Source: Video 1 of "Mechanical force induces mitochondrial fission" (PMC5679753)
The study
The authors ask how mitochondria cope with physical contact and crowding inside cells. They use motile intracellular bacteria, an atomic force microscope tip and growth on uneven surfaces, in cultured cells.

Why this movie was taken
It is part of the first set of experiments, which uses Shigella flexneri as a fast-moving object inside the cell. These bacteria can polymerise host actin on their surface into so-called comet tails, which propel them through the cytoplasm. The cells are human U2OS KERMIT cells stably expressing a blue fluorescent protein targeted to the mitochondrial matrix (mtBFP, shown in red). They were transfected with mCherry-Lifeact, which labels actin, and infected with mCherry-labelled S. flexneri; bacteria and actin therefore share one channel, shown in green. There is a single panel. Labels in the first frame point out three Shigella and one actin tail; arrowheads added by the authors mark encounters of interest. The printed clock runs from 0 to 590 s. Scale bar 2 µm (top right).

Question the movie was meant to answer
What, if anything, happens to mitochondria when a bacterium meets them inside the cell?

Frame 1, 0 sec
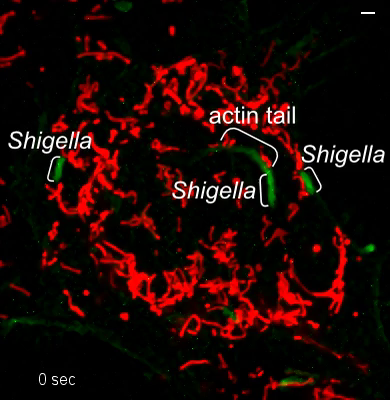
This is a U2OS cell sharing its cytoplasm with a motile pathogen. Its mitochondria, outlined by matrix-targeted mtBFP, are tubules normally remodelled by fusion (mitofusins, OPA1) and by fission, in which the dynamin-related GTPase Drp1 constricts and cuts them. In other work, *Shigella* has been shown to use IcsA at one pole to recruit host N-WASP and Arp2/3, so that actin polymerising behind the bacterium drives it forward. The experiment uses that push as a mechanical probe: does a mitochondrion that is struck or squeezed yield, move aside, or change shape or continuity?

At time zero the network is already a mix of branched tubules, short rods and isolated round pieces, so later breaks must be judged against this baseline. The central *Shigella* is probably moving, or has just moved: a curved actin tail, several micrometres long, trails from one end and records its path, with the opposite end facing sparse mitochondria. The right-hand bacterium already lies against mitochondria without a comparably thick tail, and the left-hand one sits beside tubules with no obvious tail. Because bacteria and Lifeact share a channel, I separate them by shape and brightness. Contact alone shows no effect yet; a single frame cannot reveal motion, force or division.

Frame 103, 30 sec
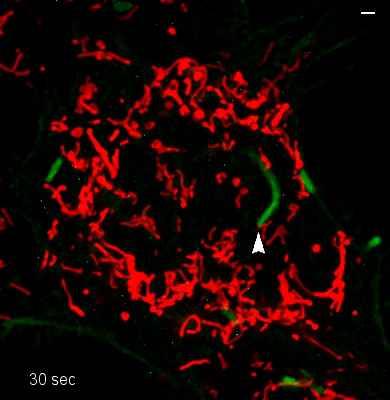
The central *Shigella* is confirmed as motile, and it has now driven its front end into a mitochondrion. It advances about 3.5 µm in 30 s, at a nearly steady 0.1 µm/s, along an arc that continues the curve of its tail. The tail stays where it was laid down while its oldest end fades. This fits actin assembling at the bacterial rear and disassembling in older parts, probably with host cofilin's help, so that the tail anchored in the cytoplasm gives the bacterium something to push against.

By 20 s the leading pole meets the upper end of a thin tubule, and at 30 s it presses against or over that end, which now looks more hooked. The rest of the tubule barely moves, so it is probably tethered and bending locally rather than being swept along. I see no clear break yet. The right-hand *Shigella* stays in place beside its mitochondria, which show no obvious response to that contact.

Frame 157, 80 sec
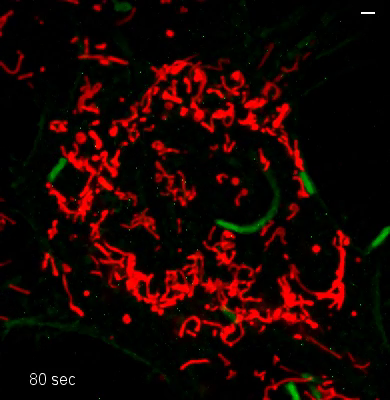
The struck mitochondrion yields without dividing, and the central *Shigella* keeps driving past it. Pushed by the front pole, the upper end of the tubule folds sideways at 30–40 s. By 60–80 s the organelle has drawn together into one shorter, thicker and brighter rod against the tail's outer side. It stays a single piece throughout, and its total mtBFP signal is within a few per cent of its value before the hit. The lost hook was therefore probably folded or drawn back into the rod rather than cut off. The bent tubule beside it was already separate at the start. The bacterium advances about 6.5 µm in 50 s, 0.13 µm/s, and curves toward the crowded mitochondria beyond, while its older tail actin continues to fade.

A clear break does occur, but several micrometres from the nearest visible bacterium. A long mitochondrion near the left-hand *Shigella* kinks at 40 s, shows a gap by 50 s, and its pieces remain apart through 80 s. This is probably ordinary Drp1-dependent fission, and it warns that one break after contact would not prove the contact caused it. The right-hand *Shigella* still rests against mitochondria without obvious effect.

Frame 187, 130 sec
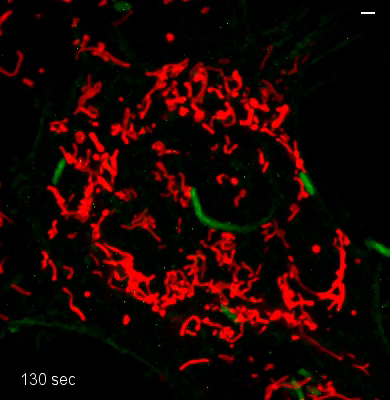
The central *Shigella* delivers a second mechanical test, reaching a mitochondrial cluster in the middle of the cell with no clear break so far. Its tail keeps pushing it along the same curved path at about 0.13 µm/s. By 120 s its front pole meets the lower end of the cluster, and by 130 s it has turned along the cluster's flank. The turn continues its existing curvature, so I cannot attribute it to deflection. The mitochondria remain largely in place, probably bending little because contact is glancing and just beginning. Older tail actin has nearly gone around the first collision site, consistent with continued disassembly.

At that site the network is joining up rather than breaking. The folded rod and its bent neighbour, separate since the start, touch at about 110 s and by 120 s close a ring with no visible gap. This could be mitofusin/OPA1-dependent fusion, but contact or overlap would look the same without evidence of matrix mixing. Mitochondria well away from the motile bacterium also rearrange, giving an active baseline, while the nearly stationary right-hand *Shigella* still produces no evident response.

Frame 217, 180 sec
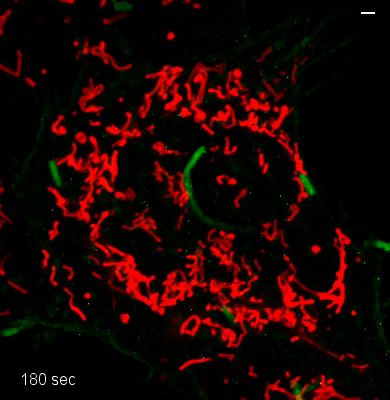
The central cluster shows that mitochondria can take sustained glancing contact with little lasting damage. *Shigella* slides its full length past the cluster and leaves it behind, covering about 6.7 µm at a nearly constant 0.13 µm/s. The cluster's thin tubule stays alongside the bacterium and then its tail, with no clear gap opening, probably because the bacterium pushes past its flank rather than driving into it. One small change does occur beside the tail: a dim stub drawn from the cluster's lower end at 150 s is a separate speck at 160–170 s. At 180 s a faint link may still join it to the cluster, so I cannot call this a division.

The actin tail yields as well: beside the cluster it shifts outward by roughly half a micrometre while the bacterium curves away. It is therefore not a perfectly fixed anchor, and probably rests in a deformable cytoplasm. Older tail actin has almost disappeared, as expected from continued disassembly.

The left-hand *Shigella* pivots without a visible tail, probably moved by its surroundings, and the right-hand one still rests against apparently unaltered mitochondria. The motile bacterium now approaches small mitochondria ahead, its next possible test.

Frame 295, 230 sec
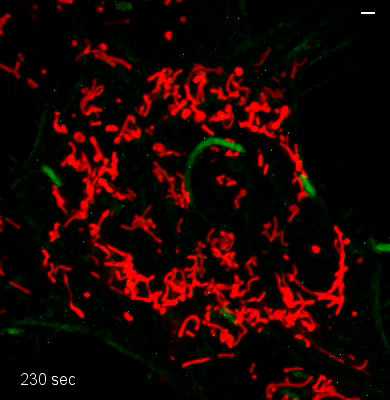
*Shigella* now hits a mitochondrion head-on, and this time the organelle appears to be divided at the point of impact. The bacterium keeps its pace of about 0.13 µm/s, and by 210 s its front pole meets the upright arm of a small L-shaped mitochondrion. The arm bows forward around the pole but is still continuous. By 220 s the bacterium has crossed it, leaving matrix signal on both flanks: a small piece on the outer side, holding about a fifth to a quarter of the signal, and the former base on the inner side. At 230 s these pieces still lie on opposite sides, and matrix signal between them is at background.

The push probably stretches and narrows the tubule locally. Whether force alone severs the membranes or Drp1 completes the cut cannot be read from a matrix marker. The marker also cannot show whether an emptied membrane thread still joins the pieces: tension can pull out mitochondrial tubules that contain no matrix (PMC10998583). Pieces that stay apart and behave independently later would strengthen the case for fission.

By contrast, the cluster brushed earlier remains largely in place as the tail beside it fades.

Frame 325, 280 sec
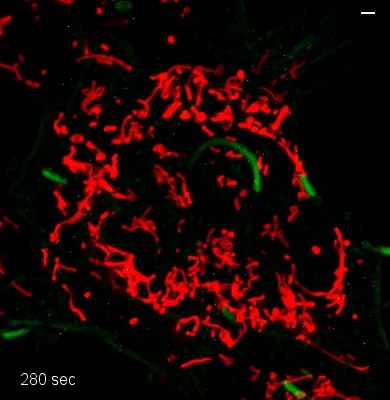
The likely division by *Shigella* has now persisted for about a minute, strengthening the case for fission. The bacterium moves on at about 0.13 µm/s, curving inward, while the small outer piece and the inner base stay on opposite sides of its actin tail. Matrix signal between them stays at background; only a matrix-free thread could be missed. The bacterium then slides past two short rods on its outer side, which tilt toward each other but are still distinguishable, as expected from a sideways push on organelles that can shift freely.

Another mitochondrion divides without visible contact. A small dumbbell-shaped one inside the bacterium's curve is continuous at 270 s, but by 280 s its head and tail are separate, about 2 µm from the bacterium and its tail. This is probably ordinary fission, though displaced cytoplasm could transmit some strain. It shows that even a break near the pathogen need not be a collision.

The network is also extending. From about 250 s, a thin tubule grows from the upper perinuclear cluster, and by 270 s it arches over to meet a neighbouring mitochondrion. Microtubule motors probably pull it out. Fusion could follow, but overlap would look the same. The left-hand *Shigella* pivots in place, still without a visible tail.

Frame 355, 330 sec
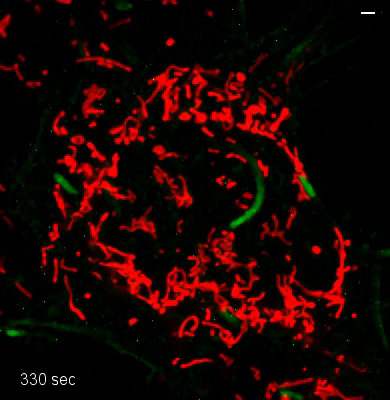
The case for fission at the head-on collision is stronger: no matrix bridge has returned between the outer piece and the inner base more than 100 s after they parted. The tail actin that crossed the site has almost depolymerised, so the pieces are no longer held apart by it. A matrix marker still cannot tell whether force or Drp1 made the final cut. The inner base itself has stretched into a longer, curved strand beside the fading tail.

*Shigella* meanwhile propels itself about 7 µm, again near 0.13 µm/s. Its push can also bring mitochondria together. The two short rods on its outer side are pressed into contact by 290 s and then remain one bright, angular body, through contact or fusion. On the inner side it passes the two daughters of the dumbbell that divided at 280 s. They stay apart and swing as it goes by, probably because a glancing push moves a short, free organelle rather than straining it. By 330 s its front reaches the edge of a looped mitochondrial cluster, the next test.

Background remodelling continues: two tubules lying nearly tip to tip below the left-hand *Shigella* draw apart, several micrometres from that bacterium. The arching tubule noted at 280 s now shows a gap from its neighbour, so that meeting was overlap or brief contact rather than stable fusion.

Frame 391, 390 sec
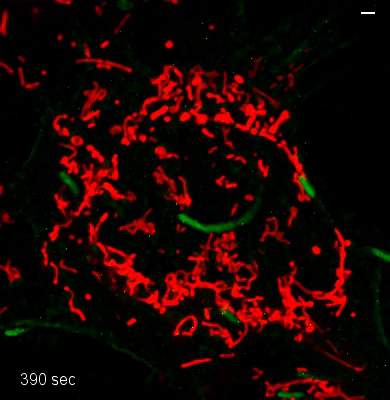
*Shigella* passes the looped cluster without dividing it, so this encounter joins those in which a sideways push leaves mitochondria intact. The bacterium covers about 8 µm, still near 0.13 µm/s, and curves along the cluster's edge. Its loops and the thin tubule pointing toward the bacterium stay beside the tail with no clear gap. A tiny curved mitochondrion is also passed closely and remains, probably because the force acts along its side. The front now approaches another clump.

The actin tail keeps a roughly constant length, so assembly behind the bacterium must nearly balance loss at the old end. At the earlier head-on site, the two products now behave as separate organelles, the best support so far for fission. A thin strand descends from the perinuclear cluster at about 360 s and joins the outer piece end to end, probably by contact or fusion. The inner base stays where it was. A waist appears in that base at 350–370 s and partly fills again by 390 s, showing that a thinning need not complete a division.

More than 10 µm away, the perinuclear network reorganises and a rod separates from a crowded group of tubules. This could be ordinary fission or overlapping mitochondria moving apart. The left-hand *Shigella* merely rocks, and the right-hand one stays put.

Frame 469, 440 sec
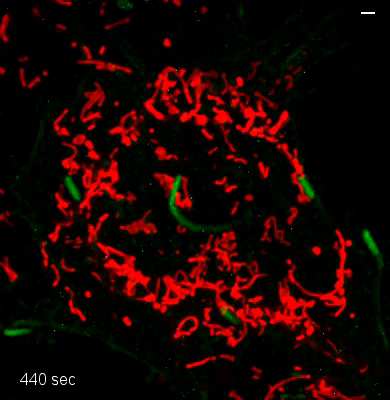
*Shigella* now drives into a folded, V-shaped mitochondrial clump and probably divides it, a second event resembling the head-on collision at 210–220 s. Its front pole meets the lower part of the outer arm by 410 s. At 420 s, bright matrix signal still runs past the pole into the base of the V. By 430 s the bacterium has crossed that strand and the signal between the two sides has dropped to background. At 440 s a bunched outer mass and the inner hairpin flank its body and new tail. Pace stays near 0.12 µm/s, within its usual variation, so the organelle offers little measurable resistance.

As at the L-shaped mitochondrion, the pole crosses a tubule rather than sliding along it, which probably strains and narrows the strand between two parts that cannot both move with the bacterium. Whether force alone or recruited Drp1 cuts it remains unknown. The parts may only have overlapped beforehand, and an emptied membrane thread would not show, so lasting separation must be tested. The inner hairpin itself stays whole. The other bacteria near mitochondria, with little movement, still cause no evident break.

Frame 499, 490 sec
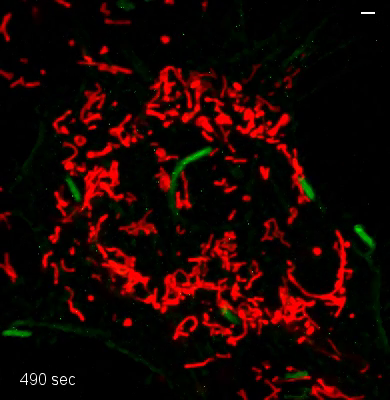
The proposed division of the V-shaped clump has held for about a minute since *Shigella* crossed it. The outer mass has drawn in from a spread, wedge-like form to a compact body against the tail, while the inner hairpin keeps its long arm on the other side. Matrix signal between them stays at background. The outer piece probably recoiled once it lost its attachment, although rotation or squeezing by the tail could look similar. The tail still lies between the pieces and may keep them apart, so fission here remains less secure than at the first head-on site.

The bacterium moves on about 6.5 µm, near 0.13 µm/s, turning past a small round mitochondrion that stays whole. By 490 s its front pole touches the end of a short rod, with no response yet. Farther ahead, the thin strand from the perinuclear cluster narrows just above the rod-like outer piece it had joined. This weak point forms before *Shigella* arrives, so it is not a product of collision.

Away from this path, a thin tubule briefly spans two mitochondrial groups near the left-hand *Shigella* at 450–460 s, then is gone by 470 s as a thicker rod lines up beside the upper group. That is probably transport or transient contact, within the network's normal remodelling.

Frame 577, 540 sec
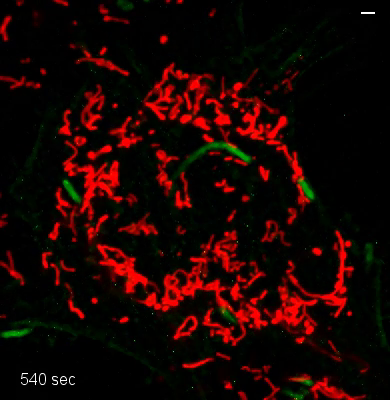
*Shigella* strikes the hanging strand at its weak point, yet the mitochondrion bends and holds. The front pole arrives at 510 s, when matrix signal between the thin strand and the short rod below it is already faint. The rod is swung onto the bacterium's outer flank at 520–530 s, and by 540 s strand and rod are joined again by matrix signal as bright as before the thinning. The rod probably pivoted about its attachment to the perinuclear cluster, and the faint neck was a narrowing or brief contact loss rather than a lasting cut.

The bacterium covers about 6.7 µm, near 0.13 µm/s. The short rod touched at 490 s swings to lie along the inside of its path and stays whole. Farther along, the former inner base of the L-shaped mitochondrion is pressed by the passing flank, and its waist thins by 540 s without yet clearly parting.

At the V-shaped clump, tail actin has largely cleared between the outer mass and inner hairpin and still no matrix bridge appears, which strengthens the case for division. The outer mass, however, has loosened into an irregular chain, so its earlier compactness was transient and is weak evidence for recoil.

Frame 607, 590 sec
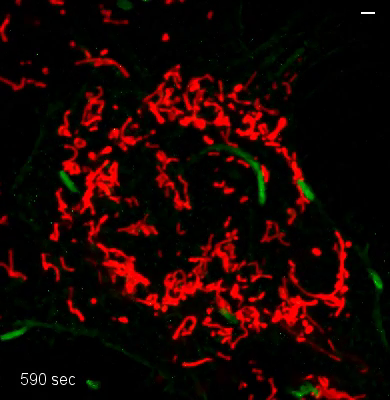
By the end of the movie, contact with *Shigella* looks able to divide a mitochondrion without always doing so. The bacterium covers about another 7 µm, near 0.13–0.14 µm/s, and meets the small wedge-shaped mitochondrion ahead of it. That organelle turns and elongates as one piece against the outer side of the tail, with its matrix signal unchanged and no fragment on the inner side, so it was pushed aside and realigned. The strand struck at 510–520 s still hangs from the perinuclear cluster with its rod-like foot attached, so it bent and was released.

The former base of the L-shaped mitochondrion fares differently. By 560 s its two halves, pressed along the inside of the bacterium's path, have come apart and stay apart. Its waist had thinned before, so the glancing push may have finished a weak point or merely coincided with ordinary fission.

At the V-shaped clump, the outer chain and inner hairpin approach once the tail has cleared, and from about 570 s matrix signal bridges them again. The parts may have fused, touched, or been joined all along by an emptied thread that refilled. The first head-on event therefore remains the stronger case for fission.

Overall, crossing a tubule most often preceded division, whereas mitochondria pushed at an end or along a side usually bent or moved. Drp1's role needs a direct test. The right-hand *Shigella* never caused an obvious break.

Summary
*Shigella* turns host actin into a motor: filaments assemble behind the bacterium, push it forward and disassemble in the older tail. In this U2OS cell, one bacterium moved at about 0.13 µm/s for 590 s, making nearly two loops through the central cytoplasm and repeatedly testing mitochondria by contact.

An early collision (20–80 s) folded a tubule into a shorter rod without losing any piece. A cluster brushed at 120–180 s stayed essentially whole. At 210–230 s, the bacterium crossed an arm of an L-shaped mitochondrion and left pieces on either side. They stayed apart, and by 360–390 s the outer piece had joined a different strand. At 410–440 s it crossed a V-shaped clump, whose parts stayed apart for over two minutes until matrix signal bridged them again at 570–590 s. Other mitochondria swung aside, bent or realigned, including a strand struck at 510–520 s and a wedge-shaped one near the end. Two rods pushed together at about 290 s became one body.

Meanwhile the network remodelled by itself, including a break far from any visible bacterium (40–80 s) and one about 2 µm from the moving one (280 s). Two nearly stationary bacteria caused no evident break.

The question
The movie answers it partly. A mitochondrion met by a moving bacterium may bend, move aside, be pushed against another, or apparently divide at the contact site. The best evidence is the head-on crossing at 210–230 s, because its products stayed apart and then behaved independently. The V-shaped clump (410–440 s) supports it less securely, since its parts may only have overlapped beforehand and were bridged again at the end. The former base of the L-shaped mitochondrion parted by 560 s beside the bacterium's path, but its waist had thinned earlier. The folded tubule (20–80 s) and the glancing contacts at 130–180 s and 330–390 s show that division is not inevitable.

Spontaneous breaks occur too, so cause rests on timing and place in very few events. A matrix marker shows neither membrane scission nor Drp1. Tension can leave mitochondrial tubules empty of matrix (PMC10998583). In the study's companion recording of Drp1-knockout cells, tubules hit by *Shigella* lose matrix signal locally and then look continuous again. A matrix gap alone is therefore not proof of fission, and the mechanism remains open here.

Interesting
1. The motile *Shigella* circles in one direction, returning to nearly the same place about every 300 s (280 and 590 s). The path is clear; its cause is not. Asymmetric actin assembly or confinement around the nucleus could bend it. A nuclear label, three-dimensional imaging and tracking in cell extract would separate these.

2. Its speed barely changes at impacts, including the apparent divisions: 10 s steps scatter around 0.13 µm/s with no clear dip. The motor may have ample spare force, or mitochondria may offer little resistance. Brief slowing could be missed. Faster imaging and calibrated force on mitochondria would test this.

3. The right-hand *Shigella* touches mitochondria throughout without an obvious break, and the two clearest separations both followed a pole crossing a tubule rather than pushing its end or side. Local strain, rather than contact alone, may matter. This is tentative, given so few events. Tests include many scored encounters sorted by angle and site of impact, non-motile *icsA* mutants, an outer-membrane marker to reveal matrix-free threads, and Drp1 imaging with Drp1 loss.

